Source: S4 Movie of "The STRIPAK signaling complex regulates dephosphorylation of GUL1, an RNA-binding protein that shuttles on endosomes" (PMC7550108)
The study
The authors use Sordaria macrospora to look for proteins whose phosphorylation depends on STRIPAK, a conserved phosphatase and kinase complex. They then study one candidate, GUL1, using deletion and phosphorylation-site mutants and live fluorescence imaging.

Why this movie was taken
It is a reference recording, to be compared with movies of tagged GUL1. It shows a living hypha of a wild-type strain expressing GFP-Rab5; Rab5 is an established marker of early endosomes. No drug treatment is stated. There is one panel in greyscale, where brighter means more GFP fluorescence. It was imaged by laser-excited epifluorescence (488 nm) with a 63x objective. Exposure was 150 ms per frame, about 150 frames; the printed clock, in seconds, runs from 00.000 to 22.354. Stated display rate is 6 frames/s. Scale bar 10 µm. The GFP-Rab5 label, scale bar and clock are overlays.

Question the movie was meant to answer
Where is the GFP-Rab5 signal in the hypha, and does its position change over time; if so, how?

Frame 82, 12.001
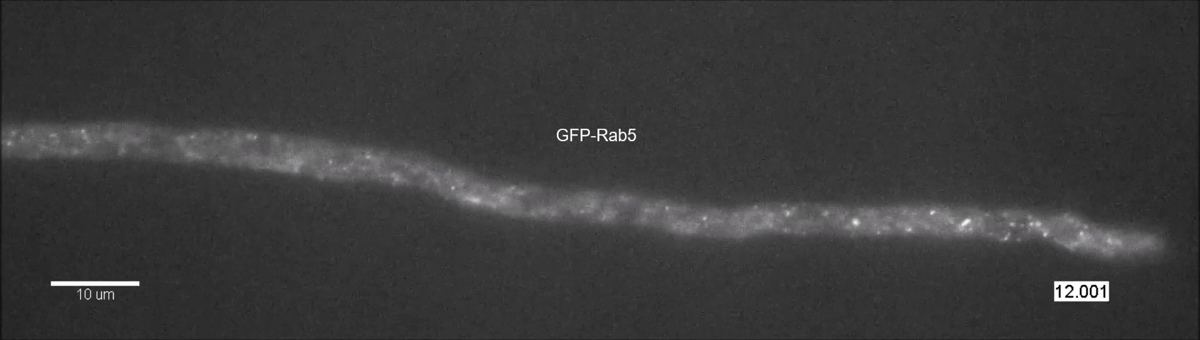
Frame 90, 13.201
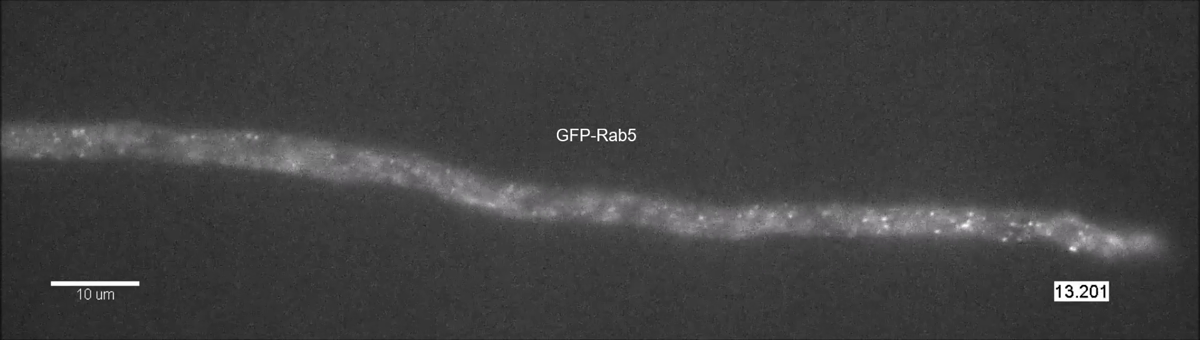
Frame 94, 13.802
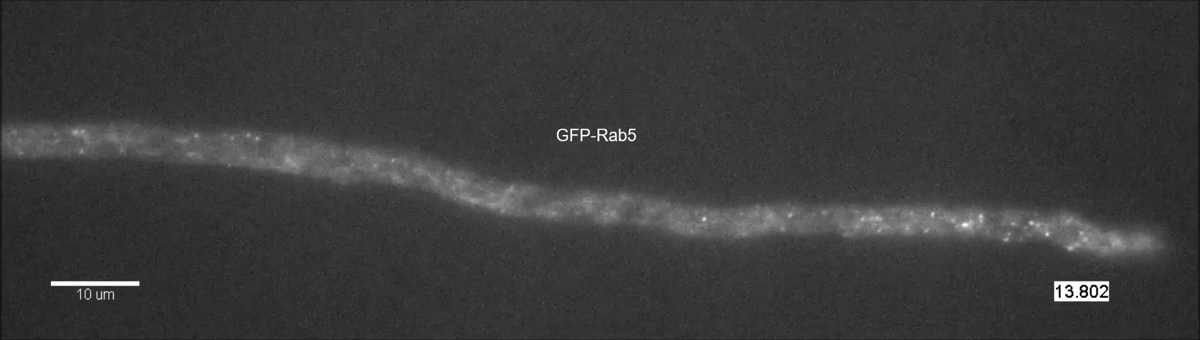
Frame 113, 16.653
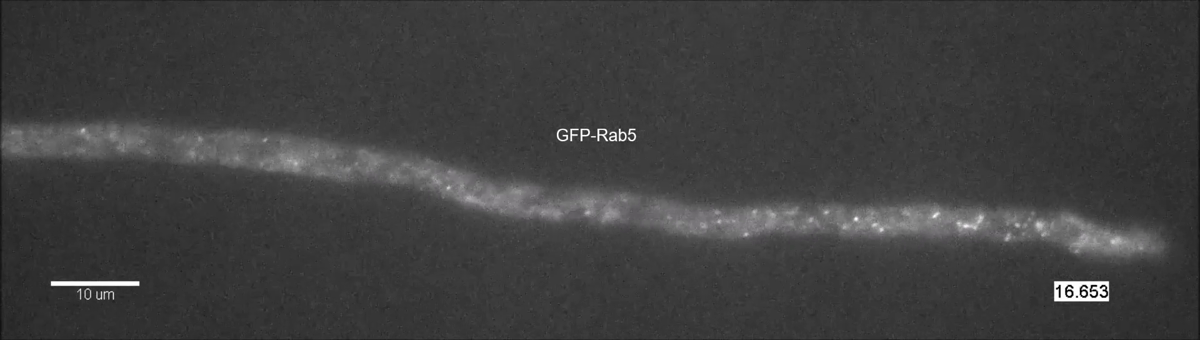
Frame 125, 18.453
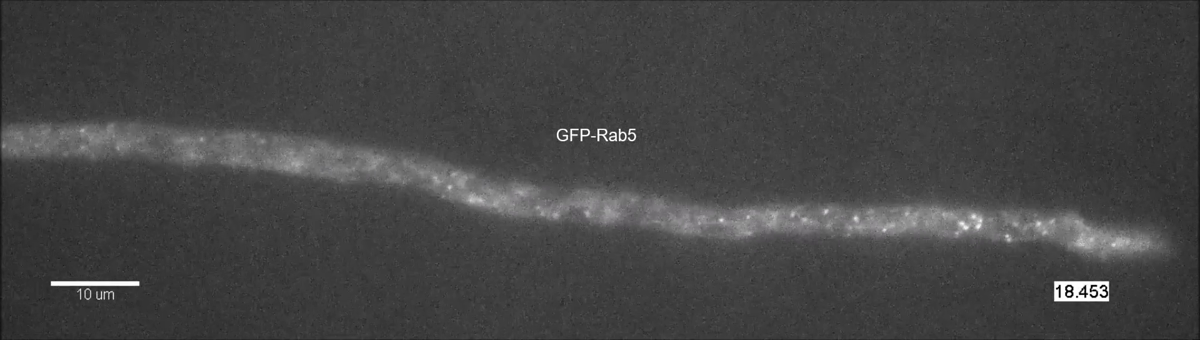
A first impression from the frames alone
Rab5 signal appears twice at the same cortical spot. Seen: a bright punctum sits at the very edge of the shoulder at 12.75-13.35 s, fades in place to a weak signal by about 14.6-15.3 s, and a sharp punctum stands at almost the same place again at 16.5 s, weak again by 16.65 s. The notes record the first appearance and fading but not the return. Inference: a fixed cortical site may repeatedly capture endosomes or support local Rab5 recruitment. Simple bobbing of one tethered endosome through the focal plane could give the same sequence.

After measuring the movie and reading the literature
Returning edge spot is probably endosomes in transit
A Rab5 spot does return to nearly the same place at the edge of one fungal hypha, but all three bright appearances follow a spot sliding along the edge toward the tip, which fits ordinary endosome traffic better than a fixed cortical site.

Three things could not be tested: microtubules are unlabelled, no drug was used on the Rab5 strain, and there is no depth information. One test I relied on also failed its control (below).

The first reader saw a Rab5 punctum at the shoulder behind the apex, saw it fade, and saw one again at 16.5 s. The bright frames are real: at f88, f102 and f112 a spot well above noise sits within about 0.16 µm of the same point. Drift is at most 0.35 px and the cytoplasm does not flash.

The sampled stills hid what happens between. A spot slides in along the concave edge from f75 to f85, stays about 2 s and dims. At f97-99 a spot moves back 1.2 µm; at f100-102 one comes forward, giving a bright appearance at 15.0 s that the first reader missed. After a dark gap a spot moves tipward through the point, brightest at f112. So 3 of 3 appearances follow tipward motion, and 1 of 3 is seen leaving tipward. Ten frames end a tipward run there, against 2.3 in shuffled order; single onsets at f102 and f112 are weak, at 7.5% and 9.5% chance. Speeds are 1.7-3.9 µm/s; the paper plots about 2.4.

Local recruitment and pure bobbing fit worse than endosomes travelling along the edge. A site that holds arriving endosomes is harder to exclude. Only 1 of 3 appearances dwells. Yet returns exceed a shifted-position null on 4 of 4 edges in the two Rab5 hyphae measured, 30-40% against 13-15%. I had explained this by wobbling puncta, since 55 of 72 returns have a near neighbour beforehand; but so do 99 of 139 non-returns (p=0.51). The excess stays unexplained: preferred pause points, shared tracks and uneven spot density are all open. It is edge-wide, and other positions show three or four episodes, so it does not single out the shoulder.

The source paper reports bidirectional Rab5 shuttling, with paused and wandering traces in Figs 7A and 8A, but not this event. The nearest review, PMC4148197, describes two-way motion and turning at microtubule ends. What is left as new is a place in one hypha and an unexplained clustering in two. The best reading, at about 78%, is ordinary endosome traffic sampled too sparsely.

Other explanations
(a) A fixed cortical site where arriving endosomes are held. FOR: three peaks within 0.16 µm; about 2 s stay in 1 of 3 appearances; edge returns exceed the null on 4 of 4 edges (0.30, 0.32, 0.35, 0.40 against 0.13-0.15). AGAINST: only 1 of 3 appearances dwells brightly, the other two being bright for one frame; the excess is edge-wide, not particular to the shoulder; other edge positions have 3-4 episodes. Motion into the site does not itself exclude capture. The null also ignores uneven track and cytoplasm density. About 13%.
(b) Local Rab5 recruitment in place. AGAINST: a moving spot precedes 3 of 3. About 2%.
(c) One tethered endosome bobbing in depth. FOR: widefield, steep brightness changes. AGAINST: 1.2-1.6 µm lateral runs. No depth data. About 6%.
(d) Drift, focus or exposure change. AGAINST: checks. About 1%.

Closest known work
Nearest: PMC4148197 (opened, review): fungal early endosomes move both ways on microtubules by kinesin-3 and dynein, and turn at plus ends or by hopping between microtubules. Same behaviour; it has no shoulder site. PMC7550108 (opened, source): same strain type and comparable speed, event not described. PMC5693997 (opened): EGFP-AoRab5 in A. oryzae, bidirectional, stopped by nocodazole and not by latrunculin B; different species. PMC9802684 (opened): in A. nidulans plus ends face the tip and dynein moves early endosomes away from them; different question. PMC8633829 (abstract only): plus ends as loading zones. Left as new: only the place, one shoulder in one hypha, and an unexplained edge-wide excess of returns in two hyphae.

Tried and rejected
Went against me: I had used '55 of 72 returns have a spot within 1.5 µm just before' against a fixed site. The missing control gives 99 of 139 for non-returns (Fisher p=0.51), so it has no weight and is withdrawn. Shifted-position null: excess of returns on 4 of 4 edges; the return detector kept f112 as a return and missed f102. Single-onset motion: 4.5-9.5% chance level; f85 not matched on its own frame. Neighbour test: weak on S6 top, and baseline 0.33 in S4. Episodes per bin: undercounts the shoulder. Benomyl: 3 appearances at the high threshold but 83 at the low one, different protein, so not a control. Scale bar: two failed attempts, fixed in a check.

